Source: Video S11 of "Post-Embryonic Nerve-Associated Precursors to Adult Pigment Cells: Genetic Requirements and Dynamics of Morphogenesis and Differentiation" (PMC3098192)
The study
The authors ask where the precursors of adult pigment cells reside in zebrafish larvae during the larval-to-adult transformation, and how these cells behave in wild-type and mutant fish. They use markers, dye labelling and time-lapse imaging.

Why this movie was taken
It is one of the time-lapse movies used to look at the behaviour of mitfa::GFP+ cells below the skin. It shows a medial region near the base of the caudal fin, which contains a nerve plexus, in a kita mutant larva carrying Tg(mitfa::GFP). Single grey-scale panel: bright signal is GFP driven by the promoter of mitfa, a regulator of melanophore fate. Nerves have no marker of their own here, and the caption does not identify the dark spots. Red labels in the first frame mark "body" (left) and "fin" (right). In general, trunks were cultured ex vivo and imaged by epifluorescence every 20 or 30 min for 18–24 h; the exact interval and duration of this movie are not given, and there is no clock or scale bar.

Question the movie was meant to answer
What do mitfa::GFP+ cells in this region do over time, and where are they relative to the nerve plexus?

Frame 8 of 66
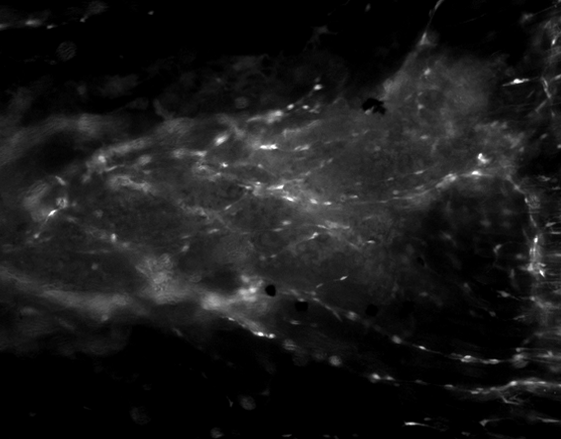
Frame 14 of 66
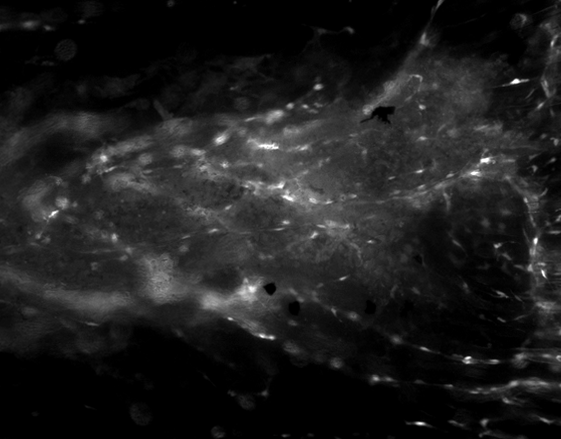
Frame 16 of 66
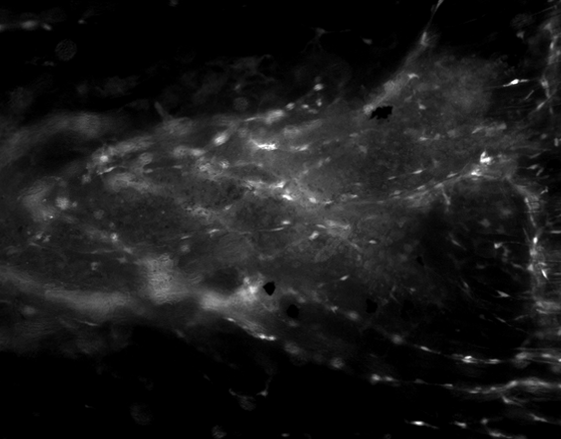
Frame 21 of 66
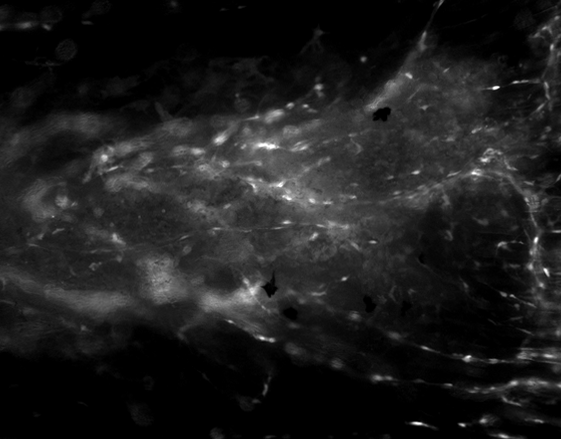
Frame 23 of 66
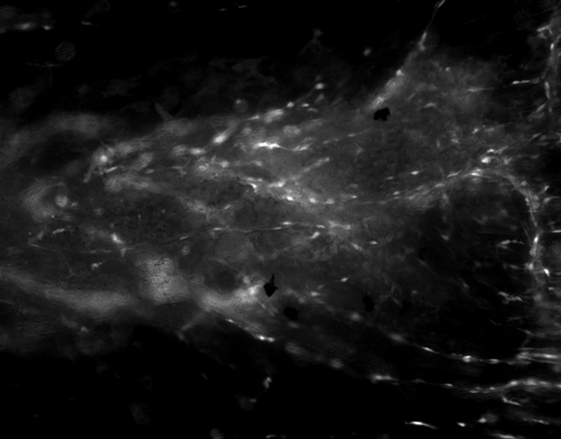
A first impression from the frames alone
One mitfa::GFP+ cell shuttles along one nerve-associated file, crosses to a second, waits beside it, then leaves for open tissue. Seen: the cell moves back and forth along one file, extends a process off it, crosses the gap, lies beside the second file for many frames, then travels away as a slender body while both files stay still. Inference: nerve association is temporary for this cell, as expected of a precursor dispersing from a nerve to the skin, and the move occurs without Kita. The files are probably nerves, but no axon is labelled here.

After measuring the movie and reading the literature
Pigment precursor cell leaves nerve, as authors showed
One cell that probably can become a fish pigment cell moves back and forth along what is very probably a nerve, crosses to a second one and then wanders off, and the authors marked this same cell with an arrow in their next movie.

Adult zebrafish pigment cells come from precursors that live along peripheral nerves, and this movie asks what such cells do near the tail-fin base. The first reader picked out one cell that shuttles on one file of cells, crosses to a second, waits and leaves. What cannot be tested should come first: this fish has no axon label, there is no depth information, the cell's fate is not followed, and no other opened movie shows the event independently.

The cell is there (1 of 1 claimed). On the upper file it goes bodyward, then finward to about x 510, then back to x 501 by frame 31. It sends a thin process off the file and crosses. Over all 60 real images the gap between the files is occupied in only two episodes: frames 32-34, by this cell alone, and frames 55-58, by another. Two cells trading places in the crossing is therefore unlikely. The cell then lies just ventral of the second file in frames 37-49 and moves bodyward from x 445 to 399 by frame 55, while two reference cells in the upper file shift 3-6 px.

Several measurements limit the story. The cell merges with a bright neighbour in frames 13-16, so the early shuttle rests on inference. Its signal is weak at frames 48-49. Contact with the second file is not resolved. It does not simply leave: it stalls, then turns back from x 389 to about 415 at the end.

The reading, a nerve-associated precursor dispersing without Kita, is the authors' own. Video S12 enlarges this recording with a six-frame offset, and its red arrow follows the same cell. Its caption says the cell traverses a nerve fibre and migrates away; the text says cells detach from nerves "to migrate more broadly through the fish"; caption S11 reports similar behaviour in wild type. Nerve identity rests on staining of other larvae (Figs 3G-I, 10B, S1). Precursor identity and skin as destination are inferred. Kita independence rests on one mutant here, and fits Fig 9A.

What the passages read leave out is small: the step between two branches, and a second cell that leaves its file and returns by frame 60. One return in two excursions, in one cultured mutant, is an anecdote. The finding is real and well read, but it is the authors' highlighted example, so it scores low.

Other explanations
1. Two cells passing through focus. For: single plane or projection; mergers with bright cells in f13-16 and f19-20. Against: one object in the gap per frame. About 4% for the crossing, about 15% for the early shuttle. z-stacks needed; cannot be run.
2. Files are not nerves (vessel, fascia, ray edge). For: no axon marker. Against: Figs 3H, 10B and the authors' identification in the captions. About 4%. Cannot be run.
3. Drift or deformation. Against: cell travels about 100 px while two reference cells shift 3-6 px. Below 1%; tested.
4. Cell passes over the files at another depth. For: no z, and it lies ventral of the second file. Against: it follows the upper file for about 40 px and reverses on it. About 10% for the upper file; quite possible for the second, so "waits beside" is safe and "attached to" is not.
5. Culture effect after decapitation. Paper found no gross survival difference and about 22% lower maximal velocity in culture. Cannot be excluded for this cell.

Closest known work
PMC3098192 (opened): the source; same cell, same interpretation. Left as new: only the wording that the cell steps between two branches, and a second cell that leaves and returns. PMC3098193 (opened): commentary; nerves as possible "convenient tramways for dispersal"; no single-cell path. PMC10139689 (opened for passages on nerve and kita): progenitors and KIT signalling in regeneration; no nerve migration in the passages returned. PMC9434083, PMC8316242 (titles and abstracts only): Schwann cell precursors as nerve-associated multipotent cells, the second as a melanocyte source; not this time-lapse.

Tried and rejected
Drift and splicing as the cause: rejected. The wide-window tracker jumped to the bright cell at x 494 in f27-31 and lost the cell at f56-57 through wrong seeds; both were re-measured. Earlier wording that the gap is empty except for this cell covered only f26-39; over all real frames a second cell also appears in f55-58. Independent repeats in S6, S7, S16: not testable. Searches returned no separate report of branch-to-branch transfer, but cover only titles and abstracts of open papers.

